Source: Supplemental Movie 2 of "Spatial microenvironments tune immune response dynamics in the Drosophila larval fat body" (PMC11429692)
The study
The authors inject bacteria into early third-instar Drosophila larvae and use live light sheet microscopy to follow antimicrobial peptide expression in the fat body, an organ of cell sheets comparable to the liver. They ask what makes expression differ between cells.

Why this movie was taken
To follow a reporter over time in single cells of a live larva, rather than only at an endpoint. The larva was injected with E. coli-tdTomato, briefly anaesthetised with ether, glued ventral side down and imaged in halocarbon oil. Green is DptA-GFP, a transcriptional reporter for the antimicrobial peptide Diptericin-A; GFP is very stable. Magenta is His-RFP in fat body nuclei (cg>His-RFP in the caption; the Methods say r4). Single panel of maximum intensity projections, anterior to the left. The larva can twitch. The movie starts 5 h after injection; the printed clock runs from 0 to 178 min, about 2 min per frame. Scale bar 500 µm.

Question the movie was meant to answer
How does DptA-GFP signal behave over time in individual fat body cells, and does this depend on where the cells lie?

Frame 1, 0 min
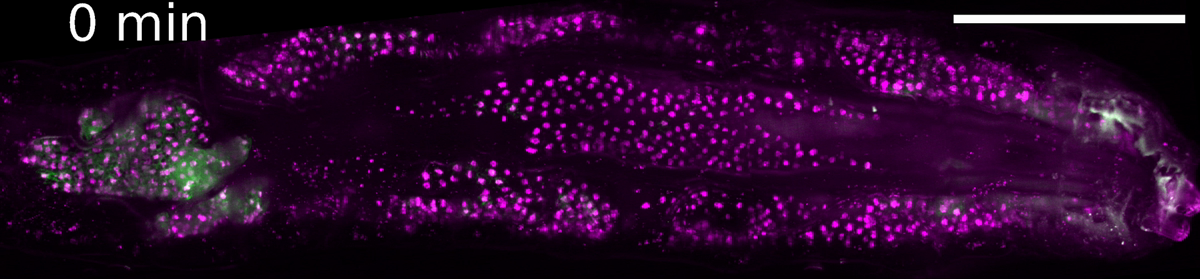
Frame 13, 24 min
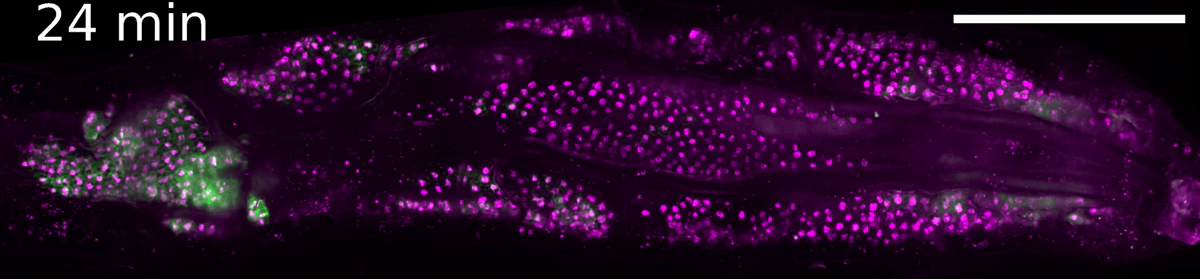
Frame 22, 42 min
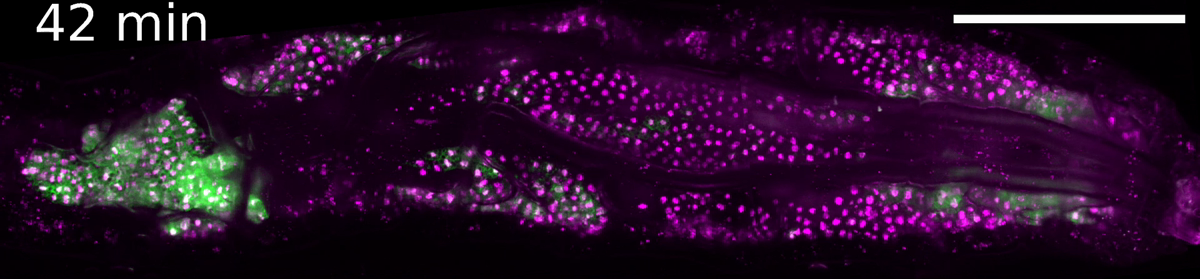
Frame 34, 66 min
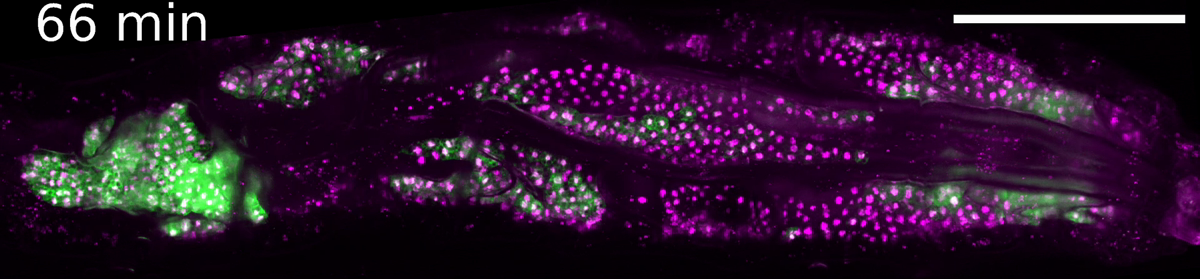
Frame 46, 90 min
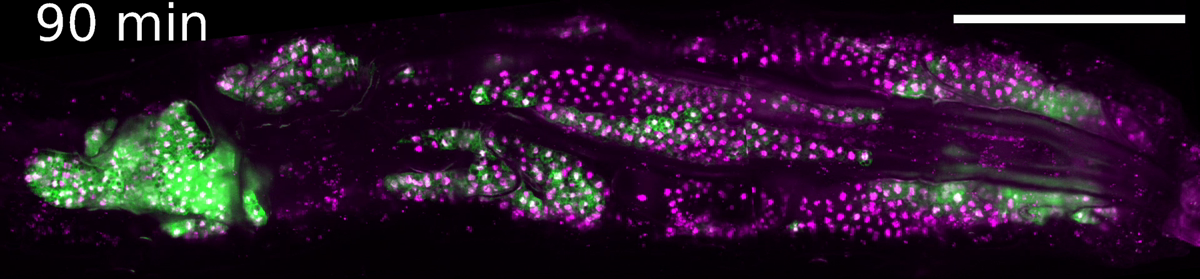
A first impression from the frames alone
Reporter is biased toward sheet margins that face the midline. Seen: in both posterior sheets the stronger DptA-GFP lies along the edge facing the midline, while many cells on the outer, body-wall side stay mostly His-RFP only. The two sides look like mirror images. In the partner central ribbon the first row to fill in also runs along the edge facing its neighbour. The notes describe mainly a front-to-rear difference, so this medial-lateral one is an added axis. Established: the larva is viewed from the dorsal side and the heart runs along the dorsal midline, with its intake region posterior. Inference: cells closest to heart-driven flow, or to bacteria held near the heart, may receive more peptidoglycan. Sheet thickness and tilt could give a similar bias in a projection.

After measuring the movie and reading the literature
Rear fat lobes respond strongest beside the midline
In the two infected fly larvae measured, cells of all four rear fat-body sheets that lie nearest the back midline showed more of an immune reporter than cells further out on the same sheets; the cause is untested, but regional differences built into the tissue fit better than blood flow from the heart.

First, what is missing. Nobody has measured the medial-lateral difference in 3D with depth correction, without a heartbeat, or without infection. The cause is therefore untested.

What is seen: after infection, fat body cells switch on Diptericin at rates that depend on position. The authors describe a front-to-rear pattern, high at both ends. The first reader noticed that the edges of the rear sheets facing the midline are brighter than their outer sides. In the two time-lapse larvae this holds in 4 of 4 rear sheets. Using only bright nuclei, and shuffling cells only within narrow front-to-rear windows, the medial third exceeds the lateral third in 14 of 14 sheet-frames, significantly in 13. These are repeats of four sheets. Raw ratios overstate the effect, because lateral nuclei are dimmer and the green display is clipped. In Movie 3 the excess appears with almost equal nuclear red. A 3D rendering of a third larva shows a rear dorsal horseshoe above darker flanks.

Several measurements go the other way. Movie 3's upper rear sheet has no clear gradient in its first frame. Middle and lateral thirds are not ordered at frame 30 of the main movie. Half-rise times are not ordered. Side-view profiles of the 3D larva are mixed. The anterior upper sheet also shows some medial slope, in 4 of 6 frames, so the bias may not be special to the rear. The ribbon part of the claim fails as a rule: one ribbon leans weakly inward in each movie, and in Movie 3 the other leans outward early.

The proposed cause, heart-driven delivery of peptidoglycan, is not supported. Larvae without a heartbeat keep the front-to-rear pattern, and receptor overexpression without infection reproduces it. One heartbeat-less image still shows a rear horseshoe. Because both tests were scored front to rear only, a smaller heart contribution to the medial bias remains possible.

I favour an intrinsic boundary: the bright margins as forward arms of a primed dorsal-posterior region. In the transcriptome of one uninfected larva, a posterior cluster lies above another at the same front-to-rear position. That the borders coincide is inference.

The nearest paper is the source itself. Its caption names the 'posterior-dorsal' fat body, and Fig. 3A, from this movie, shows the margins. The figures opened plot front to rear only, and the passages read, also in the published version, give no medial-lateral measure. What remains new is a measured within-sheet difference in two larvae: a modest refinement, and a caution against pooling rear cells.

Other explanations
(a) Heart-driven flow or bacteria held at the heart (about 12%). For: the bright margins flank the heart, and bacterial signal lies along it (Fig. 4F, J); the anterior upper sheet has some medial slope. Against: without a heartbeat (N=5) the A-P U-shape persists, and PGRP-LC.a overexpression without infection (N=18) reproduces it; ribbons near the midline are slow and 1 of 4 leans outward early. Both experiments were quantified along A-P only, so a heart contribution to the medial-lateral part is not excluded.
(b) Depth, tilt, thickness or scatter in the projection (about 13% as main cause). For: red also falls laterally in several frames; some Movie 1 side-view columns show no steeper green fall than red, and its green is log-transformed. Against: 14 of 14 bright-nucleus comparisons keep the sign; Movie 3 upper sheet, frame 36, has red 200 / 211 / 214 with GFP 218 / 171 / 40; 1 complete-responder image is green to the lateral edge. Optics probably enlarges the fold.
(c) A-P gradient on a slanting sheet (about 5%). Against: permutation within A-P windows, 13 of 14 significant. A gradient along the curved horseshoe belongs to the favoured explanation.
(d) General free-edge effect (about 3%). Against: in the posterior sheets correlation of GFP with distance from the sheet centre runs from -0.41 to +0.05.

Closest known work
NEAREST: PMC11429692 (source, opened): posterior-dorsal enrichment whose A-P pattern is independent of heartbeat and of infection. Same pattern. What is left as new is only the measured medial-over-lateral difference inside each posterior sheet at matched A-P position (4 of 4 sheets, 2 larvae), which the paper pictures but does not measure in the parts read.
PMC12885378 (PLoS Genet 2026 version, opened by passages): same captions and results in those passages; no medial-lateral measure found.
PMC12852179 (EMBO Rep 2025, opened by passages): abd-A/Abd-B and Wnt give larval fat cells regional identity, thoracic versus abdominal, for lipid metabolism; no immune reporter in the passages read.
PMC3510235 and PMC7688319 (not opened, search openings only): pathogens and hemocytes gather at insect hearts; a lead for the heart rival only.

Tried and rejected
Margin brightening in general. Inner-edge filling of ribbons as a rule: 3 of 12 main-movie ribbon frames have intervals excluding 0, and one Movie 3 ribbon leans outward early. A travelling medial-to-lateral onset: half-rise times not ordered. Raw 10-50 fold ratios: inflated. Main-movie saturation is 0-2% of posterior nuclei and not an issue; Movie 3 reaches 37% late, so its unsaturated frame 6 is cleaner. Movie 3 frame 12 has a motion split and was not used. Claim that other sheets are clean negatives: withdrawn, because the anterior upper sheet has medial slope in 4 of 6 frames. Claim that Movie 1 side views uniformly show a steeper green fall: withdrawn, mixed columns.

